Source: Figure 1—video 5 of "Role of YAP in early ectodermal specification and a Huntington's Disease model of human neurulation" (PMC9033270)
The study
The authors grow human embryonic stem cells (RUES2 line) on 500-µm circular micropatterns, where they self-organise into "neuruloids", a model of human neurulation. They ask what the Hippo pathway and its effector YAP do as ectodermal lineages form. Cells get three days of neural induction (SB431542 and LDN193189), then BMP4 with SB431542 from day 3.

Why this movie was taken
It is a detail view of a wild-type (non-Huntington's) colony treated with TRULI, an inhibitor of the Lats kinases, which phosphorylate YAP; other videos show colonies without TRULI. Green is YAP tagged with GFP at its own gene (both alleles); red is H2B-mCherry, marking nuclei. One panel shows a portion of the colony including its edge. The caption gives the period as 18 to 24 h after BMP4 addition; no clock or scale bar is visible, and the frame interval and TRULI dose for this movie are not stated. Video 6 shows the same portion with YAP-GFP alone.

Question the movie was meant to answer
With Lats kinases inhibited, how do the level and location of YAP, across the colony and within cells, behave over this period?

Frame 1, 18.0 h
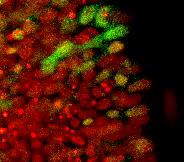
This is the margin of a human ectodermal colony several hours after BMP4 was added to neurally induced cells. The label says 18 h, but the same cells appear in the whole-quadrant movie of this colony at the 20th of its 48 images spanning 24 h. This frame is therefore probably about 10 h after BMP4, and successive images are about 30 min apart. Cells here are choosing between neural and non-neural fates, and in related micropatterned colonies the response to BMP is strongest at the edge (PMC9106331). In dense epithelia, Hippo signalling holds YAP in the cytoplasm or degrades it (PMC8149661); unphosphorylated YAP enters nuclei and acts with TEAD factors. TRULI should lift that brake, so the test is whether YAP rises and turns nuclear everywhere, or only in some cells.

YAP is strikingly uneven. A few cells at the margin, and an elongated file reaching inward from it, hold far more YAP-GFP than their neighbours. Their YAP overlaps H2B-mCherry but also fills the cell body and the narrow stretches between nuclei, so it is abundant without being strictly nuclear. Other edge cells carry moderate YAP largely confined to the nucleus, while most interior nuclei, and some at the edge, show little. Lats inhibition has therefore not equalised YAP by this point, perhaps because cells differ in YAP production, stability or drug response. Small, intense H2B spots in the interior are probably condensed chromatin from dying cells.

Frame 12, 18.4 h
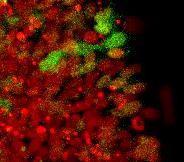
The marginal cells rearrange over two successive images, about an hour at the likely spacing, while the YAP difference between neighbours persists. The same small group stays YAP-rich: the brightest cell at the edge shortens and rounds, its link to the inward-reaching file narrows to a thin strand, and the two cells beside it shift from lying side by side to being stacked. This suggests that high YAP belongs to particular cells and outlasts a change of shape, rather than following momentary stretching.

YAP still fills these cell bodies as well as overlapping H2B, so no wave of nuclear entry is visible. Some moderate edge nuclei now show less YAP relative to H2B, though cells moving through the focal plane could explain that. Most interior cells remain YAP-poor despite TRULI.

One edge nucleus now appears as an intense H2B ring around a dark centre, either a prometaphase chromosome ring seen end-on or dying chromatin; its next shape should help decide.

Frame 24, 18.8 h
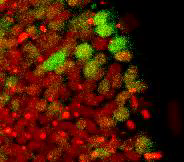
The edge cell with the H2B ring has divided, which settles the earlier uncertainty: its chromosomes went from ring to compact plate to two parallel masses separated across the plate's axis, so the ring was prometaphase and the cell is now in anaphase or telophase. Division therefore continues at the margin under TRULI. A second dense H2B bar has appeared farther along the edge, where large, moderately YAP-positive nuclei lay. It is probably another metaphase plate and carries little YAP, as expected if YAP disperses when the nuclear envelope breaks down.

The YAP-rich file has separated into individual cells. Its thin link to the margin is gone, and the cell next to it has rounded, with YAP now concentrated over its H2B; a neighbour has also become rounder and more YAP-rich. These cells may have retracted and shifted YAP into their nuclei, but a change of focal plane could do the same. Most interior cells still hold little YAP.

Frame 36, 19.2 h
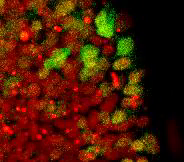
Cells near the margin keep cycling under TRULI, including cells with very little YAP. A compact H2B plate has formed just inside the edge, where a large, dim, YAP-poor nucleus lay. The clear zone around the plate has almost no YAP-GFP, so entering mitosis does not require high YAP here. One image earlier, a second YAP-poor nucleus, wedged among the YAP-rich edge cells, condensed inside a similar clear zone; two small dim nuclei now lie in its place, so it has probably divided too. The two anaphase masses of the earlier division are no longer compact. Dimmer, larger YAP-poor nuclei lie near their place, probably the daughters decondensing their chromatin. The other edge plate has also gone, but its outcome is unclear.

Among the YAP-rich cells, two are touching again, and YAP extends beyond their H2B. This weakens the earlier suggestion that retraction drove YAP into nuclei. The elongated cell first narrows, then shows H2B near its middle with YAP strongest toward its ends, so much of its YAP remains cytoplasmic. Lats inhibition has still neither spread high YAP to most interior cells nor made it strictly nuclear in the richest ones.

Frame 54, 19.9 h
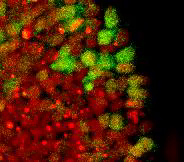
Cells with substantial YAP also divide under TRULI. Just inside the margin, where a moderately YAP-positive nucleus lay, an H2B bar now sits in a YAP-filled cell, most likely a metaphase plate with YAP dispersed around it. Since a YAP-poor cell entered mitosis earlier, YAP level does not predict division here. That earlier plate is gone; two rounded nuclei with moderate YAP near its place could be daughters, but its anaphase was not captured. At the outer margin, a YAP-poor H2B mass condenses and stays dense and irregular over several images without splitting, so it may be a dying cell or a slow mitosis.

The YAP-rich cells keep changing shape. The brightest edge body narrowed into a rod and now appears as two lobes joined by a thin neck. Two stacked cells made up this body earlier and no plate or paired chromosome masses were seen, so their separation is likelier than division. Deeper in, YAP with little H2B has filled the gap toward the edge, probably cytoplasm or a cell entering the focal plane, while the adjoining rounded nucleus has YAP over its H2B. YAP thus occupies both compartments, and most of the deeper interior remains YAP-poor.

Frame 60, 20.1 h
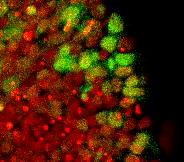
The YAP-positive cell just inside the margin has moved from metaphase into anaphase, confirming the plate identified earlier. Its single H2B bar has been replaced by two roughly parallel bars on either side of its former position, separated across the plate's axis by more than a nuclear width. YAP-GFP remains in the space around the bars, so this cell has segregated its chromosomes while carrying appreciable YAP under TRULI.

The two lobes of the brightest edge body are now distinct rounded cells, each with YAP over H2B, and the neck between them has faded. This fits the two stacked cells seen earlier moving apart. Deeper in, the YAP patch with little H2B has broken up, leaving small bodies beside neighbouring YAP-rich cells, while the thin YAP-filled extension below has largely gone. These cells have probably retracted or left the focal plane.

Across the colony, YAP has been climbing quietly: its mean signal at the margin and in the upper interior is now about one and a half times that of the first frame, while H2B is unchanged. The deep lower interior has not shared in this rise.

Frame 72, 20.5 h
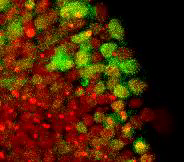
The YAP-positive division probably passes from anaphase into its late stages. Its two H2B bars have gone, and two smaller, dense H2B masses now lie farther apart along a tilted axis, each at the side of a YAP-rich body. If these are the daughters, both inherited substantial YAP under TRULI; however, YAP-rich neighbours overlap them, so the lineage and cytokinesis are not certain.

The marginal cells keep exchanging contacts. Two moderately YAP-positive edge nuclei go from stacked to nearly side by side as one moves inward. A YAP-rich edge cell joins the narrow YAP body beside it, then rounds while staying connected. The two separated lobes noted earlier remain distinct cells. Lower on the margin, an irregular clump of condensed H2B appears beside a spread of YAP-filled cytoplasm, then gives way to a round cell with YAP surrounding and overlapping dense H2B. This cell could be in mitosis or just leaving it, but neither a plate nor a clear pair of chromosome masses is resolved.

Deeper in, an H2B-poor YAP patch condenses into a small round body, probably a cell fragment or cytoplasm in cross-section. Most of the deeper lower interior remains YAP-poor.

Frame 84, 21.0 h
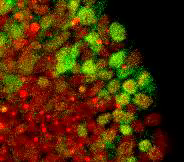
Recently condensed chromatin near the lower margin returns to an interphase-like state, and the resulting nuclei contain YAP. Just inside the edge, small dense H2B masses give way to larger, rounder nuclei with YAP over their H2B. Some are probably daughters of recent divisions, which would mean YAP re-enters nuclei as their envelopes re-form, but crowding prevents pairing them. The rounded edge cell now has a diffuse, YAP-positive nucleus and never showed a plate or anaphase, which fits mitotic exit or a shift in focal plane better than entry.

The YAP-rich cells keep remodelling. One edge cell tapers outward, then rounds; its neighbour spreads and now shows a YAP-positive nucleus beside a YAP-filled cell body, so both compartments still hold YAP. Deeper in, the small H2B-poor YAP body fades from view.

YAP dims at every depth for one image, probably through focus or illumination because all cells change together, then rebounds above its earlier level. Beneath such fluctuations the rise continues: the share of the colony with clear YAP has grown from about one eighth at the start to over a third. The deep lower interior remains YAP-poor.

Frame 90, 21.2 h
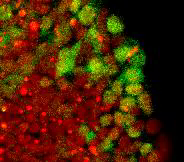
Another cell at the margin has entered mitosis under TRULI. A dense H2B bar, most likely a metaphase plate, now lies against a YAP-rich edge cell, with YAP-GFP filling the space on its outer side. This fits YAP dispersing through the cell once the nuclear envelope breaks down. The mother is uncertain: the nucleus last seen here was large and YAP-poor, so a YAP-richer neighbour may have moved in. The small H2B spot below the plate need not be a lagging chromosome, since a similar one was already nearby.

The neighbouring edge cells have packed together and drawn inward. One YAP-rich cell now shows a YAP-positive nucleus surrounded by YAP-filled cytoplasm, so even here YAP is not confined to nuclei. The nucleus below it lies stretched along the margin, probably as cells squeeze past each other. Deeper in, a new H2B-poor YAP patch appears beside a moderately positive nucleus, but most interior cells remain YAP-poor.

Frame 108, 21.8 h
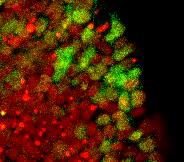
Mitosis continues at the margin under TRULI, in cells with both high and low YAP. The edge plate noted earlier is gone in the next image, about 30 minutes later at the likely spacing, so any anaphase fell between images. Two compact YAP-rich bodies appear below it; they could be daughters or existing neighbours. A second dense H2B bar, probably a metaphase plate, then forms briefly farther inside, beside YAP-filled cytoplasm. It is already gone, leaving diffuse, moderately YAP-positive nuclei that may be its daughters. A third bar now lies beside the uppermost bright edge cell, where YAP-poor nuclei lay, and it has almost no YAP on or around it.

The small H2B spot near the first plate is now at the outer margin, still compact, so it is more likely dying chromatin being shed than a lagging chromosome.

The uppermost bright edge cell goes from round to angular to elongated while remaining YAP-rich throughout. Deeper in, the H2B-poor YAP patch brightens, then gives way to a dim, moderately YAP-positive nucleus. The lower interior remains YAP-poor, whereas much of the upper interior now carries moderate YAP.

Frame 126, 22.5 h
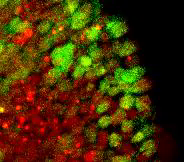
YAP continues its gradual climb along the margin and in the adjoining upper interior under TRULI. Several lower-edge nuclei show more YAP over their H2B, while the deep lower interior remains mostly YAP-poor. Each of the three image steps here adds a similar amount to the area with clear YAP, from about a quarter to two fifths of the colony. Part of that recovers a colony-wide dimming at the start of the interval, but the level now exceeds anything earlier. Accumulation or stabilisation of YAP within cells therefore explains the trend better than a single change of focus.

The cell beside the YAP-rich inner group goes from elongated to flattened to round, and YAP ends up concentrated over its H2B. The inner group itself becomes broader and more compact, with YAP filling its cytoplasm, so localisation still differs between neighbours.

The YAP-poor plate near the uppermost edge cell is gone, leaving small, dim nuclei that may be daughters. Dense H2B now flanks a nearby YAP-rich cell, resembling anaphase, but one mass was already there. The compact marginal H2B spot persists among the cells, so my suggestion that it was being shed is unsupported.

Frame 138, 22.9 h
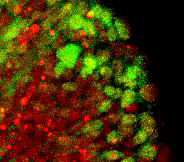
The high YAP seen at 22.5 h holds. After one image in which all depths dim slightly, the margin regains its level and the upper interior reaches a new high, so a single shift of focus cannot explain the rise. YAP-positive nuclei remain common along the lower margin, and the upper margin now carries a nearly continuous row of YAP-rich cells. Much of that row formed by movement: edge cells slid along the margin, one gaining YAP on the way, and left a YAP-poor nucleus exposed behind them. The deep lower interior is still mostly YAP-poor under TRULI.

The cell beside the inner group stretches and then becomes compact again, with YAP back over its H2B, while the inner group keeps YAP throughout its cell bodies. Their high YAP again outlasts changes in shape.

Just inside the margin, H2B has condensed into a flattened, YAP-poor mass where a dim nucleus lay, possibly a cell entering mitosis. The dense masses I compared to anaphase remain compact without steadily separating, which weakens that reading. The marginal H2B spot flattens against the exposed nucleus, with its fate still unclear.

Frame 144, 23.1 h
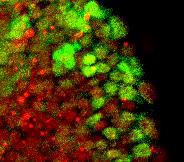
The YAP-rich cells near the margin mostly change shape and spacing, while YAP keeps its uneven pattern under TRULI. Beside the inner group, the cell I described as compact, with a YAP-filled lobe below, is now two rounded bodies divided by a dark cleft. H2B is clearer in the upper one, but no plate or paired chromosome masses were caught, so two overlapping cells separating is at least as likely as division. A dense H2B spot at their junction may have come from the neighbouring cell.

The inner group opens into several lobes and puts out a short YAP-filled protrusion. H2B is now visible near its centre, and YAP is about as strong over it as around it. Its YAP therefore fills nucleus and cytoplasm alike, although the signal here is near the top of the display range, which could hide a difference.

The flattened YAP-poor H2B mass has given way to a dim nucleus with a small bright remnant, which does not support mitotic entry. The marginal H2B spot is round again at the outer boundary, consistent with dying chromatin. The lower interior stays YAP-poor.

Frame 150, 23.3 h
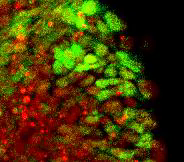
The marginal cells shift and deform together while the YAP pattern under TRULI holds. Cells near the edge move about a quarter of a nuclear width, mostly along the margin, and several round YAP-positive cells become slender. The lower interior moves much less and does not flatten in the same way, so this is more likely local reshaping of the margin, as neighbours pull or squeeze past one another, than movement of the whole sample.

The two rounded bodies beside the inner group now differ: the upper keeps a compact, H2B-positive nucleus rich in YAP, while the lower flattens into a YAP-filled strip reaching toward the inner group. This unequal behaviour gives no support to a recent division. The inner group's protrusion has swollen into a rounded lobe, and YAP is about as strong over its visible H2B as around it.

Lower along the margin, dense H2B appears beside a YAP-positive cell where a dim nucleus lay; it could be mitotic or dying chromatin. The lower interior remains YAP-poor.

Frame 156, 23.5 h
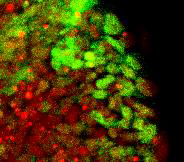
Many marginal cells regain rounder shapes in the next image while keeping their YAP. The slender cells near the lower edge shorten and thicken, and a flattened cell farther down gives way to rounder YAP-positive bodies. The probable half hour between images is ample time for such reshaping, and the flattening at 23.3 h had not extended to the lower interior, so local crowding or pulling remains the better explanation.

Rearrangement also continues beside the inner group. The YAP-filled strip divides into a lobe touching that group and a small round body under the compact, YAP-rich nucleus, which carries the dense H2B spot. A retracting or fragmenting cell process would explain this better than mitosis, since no paired chromosome masses appear. The inner group is again nearly continuous, with YAP throughout.

The dense H2B lower on the margin is gone, with no anaphase seen, leaving its nature unresolved. Nearby, a curved YAP-filled strip now runs beneath YAP-poor nuclei, probably cytoplasm of a cell wedged between neighbours. The deeper lower interior stays YAP-poor despite TRULI.

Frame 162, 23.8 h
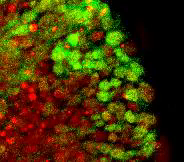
The inner YAP-rich group resolves into several rounded cells without losing its YAP. One bright cell now lies apart at its upper side, others line the left, and dark gaps or dimmer nuclei separate them, so what looked like one mass was several overlapping cells. The compact, H2B-rich nucleus beside it and the small body below are no longer distinct. YAP-rich cells occupy their place, through spreading, replacement or a new focal plane.

Toward the margin, an elongated YAP-rich body becomes two touching round ones, and a slender edge cell becomes two lobes. Neither shows a plate or paired chromosome masses, so separation of overlapping cells is more likely than division. At the upper edge, a short dense H2B bar has appeared within a YAP-rich stretch and may be a metaphase plate. The curved strip breaks into small pieces, consistent with cytoplasm weaving through the focal plane.

YAP-rich cells remain common along the margin and upper interior, while the lower interior stays YAP-poor despite TRULI.

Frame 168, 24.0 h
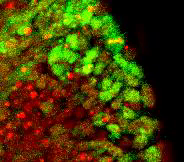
A YAP-rich cell at the upper margin enters mitosis, the clearest case yet of YAP redistributing in a dividing cell. At 23.8 h this cell was round, with bright YAP over its nucleus. In the next image, probably about 30 minutes later, its H2B is a sharp bar, most likely a metaphase plate seen edge-on, and dimmer YAP spreads to both sides. Loss of the nuclear envelope would let nuclear YAP mix through the cell in this way, and in cultured human cells YAP is excluded from condensed mitotic chromosomes (PMC7486942). YAP signal over the bar may therefore come from cytoplasm above and below it.

The inner YAP-rich cells merge and shift again, while two neighbours stack into an oblique column. Dense H2B spots at its base and below the inner group remain unidentified.

By 24 h under TRULI, YAP is abundant along the margin and upper interior, in both nuclei and cytoplasm, but the lower interior remains YAP-poor. Lats inhibition therefore has not made YAP uniform here; how much of the broadening it caused requires the untreated colonies.

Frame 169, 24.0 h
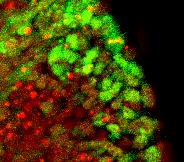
The colony shows no visible change: every cell, and even the grain of the YAP-GFP signal, matches the previous frame. This is almost certainly the same time point repeated, so it cannot be read as a pause in the cells' movement or as a metaphase arrest. The dividing cell at the upper margin still has its H2B bar with dimmer YAP on both sides, and the movie ends before showing whether it reaches anaphase or whether YAP returns to the daughters' nuclei.

The final state therefore stands as described. With Lats kinases inhibited, YAP is abundant along the margin and upper interior, in both nuclei and cytoplasm, while the lower interior remains YAP-poor.

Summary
Lats kinases normally phosphorylate YAP, which keeps it in the cytoplasm or marks it for degradation; TRULI should relieve this brake. At the start (labelled 18.0 h) YAP was nevertheless patchy: a few marginal cells and an inward-reaching file were YAP-rich, other edge nuclei held moderate YAP, and most interior nuclei held little. Marginal cells then changed shape, exchanged contacts and divided, while differences between neighbours persisted. Chromosomes separated in an edge cell at 18.8 h and in a YAP-positive cell at 20.1 h; YAP-poor plates formed too (19.2 and 21.8 h). YAP rose gradually, clearly so by 20.1 h, and by 24.0 h its mean signal was about 2.6-fold higher at the margin and in the upper interior, with a metaphase plate in one YAP-rich cell. The deep lower interior stayed nearly flat until about 22.5 h and ended far lower. The same cells in the whole-quadrant movie of this colony suggest images about 30 min apart, so the movie probably covers about 10 to 24 h after BMP4 rather than 18 to 24 h.

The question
With Lats inhibited, YAP rises steadily but stays uneven, highest at the margin and upper interior (compare 18.0, 20.1, 22.5 and 24.0 h). Within cells it is often nuclear: most YAP-positive marginal nuclei are brighter than their surroundings, by about 1.8-fold early and 1.5-fold late, though the richest cells also hold much cytoplasmic YAP. No synchronous nuclear entry is seen. An untreated colony also gains YAP at its edge between 14 and 24 h, so the rise itself does not require TRULI. TRULI goes with more YAP: about four times the untreated marginal signal at 14 h and twice at 24 h, when nearly all segmented marginal nuclei, against about half, pass the same YAP threshold. The nuclear-to-surrounding ratio is similar in both, so the clearer difference is in how many nuclei carry YAP. The movie answers partly: each condition is one colony, display scaling may differ, brightness fluctuates between images, and cells overlap without a membrane marker.

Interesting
1. The deep lower interior stays YAP-poor despite TRULI and holds many compact H2B spots, probably dying chromatin. Low YAP production, Lats-independent turnover, poor drug access or cell death could explain this. The pattern is clear, its cause is not, and depth may contribute. Test with YAP mRNA, phospho-YAP and cleaved caspase-3 staining, and LATS1/2 knockout.

2. The richest cells retain cytoplasmic YAP; at 23.1 h it is about as strong around H2B as over it. Lats inhibition may be incomplete: 10 µM TRULI lowered YAP phosphorylation by only about 30% in human retinal organoids (PMC9282237). Nuclear import or TEAD binding could also be limiting. I am fairly confident of the cytoplasmic pool, less so of its size. Test with a membrane marker, confocal stacks, a TRULI dose series and blocked nuclear export.

3. Cells divide at very different YAP levels, and YAP spreads around the chromosomes (20.1 and 24.0 h). In other human cells YAP leaves mitotic chromosomes and re-enters nuclei as target genes are switched on (PMC7486942). Inheritance could therefore help maintain YAP-rich groups, but this is a guess, because daughters could not be paired reliably. Test by tracking lineages in three dimensions and comparing sisters' YAP with that of unrelated neighbours.

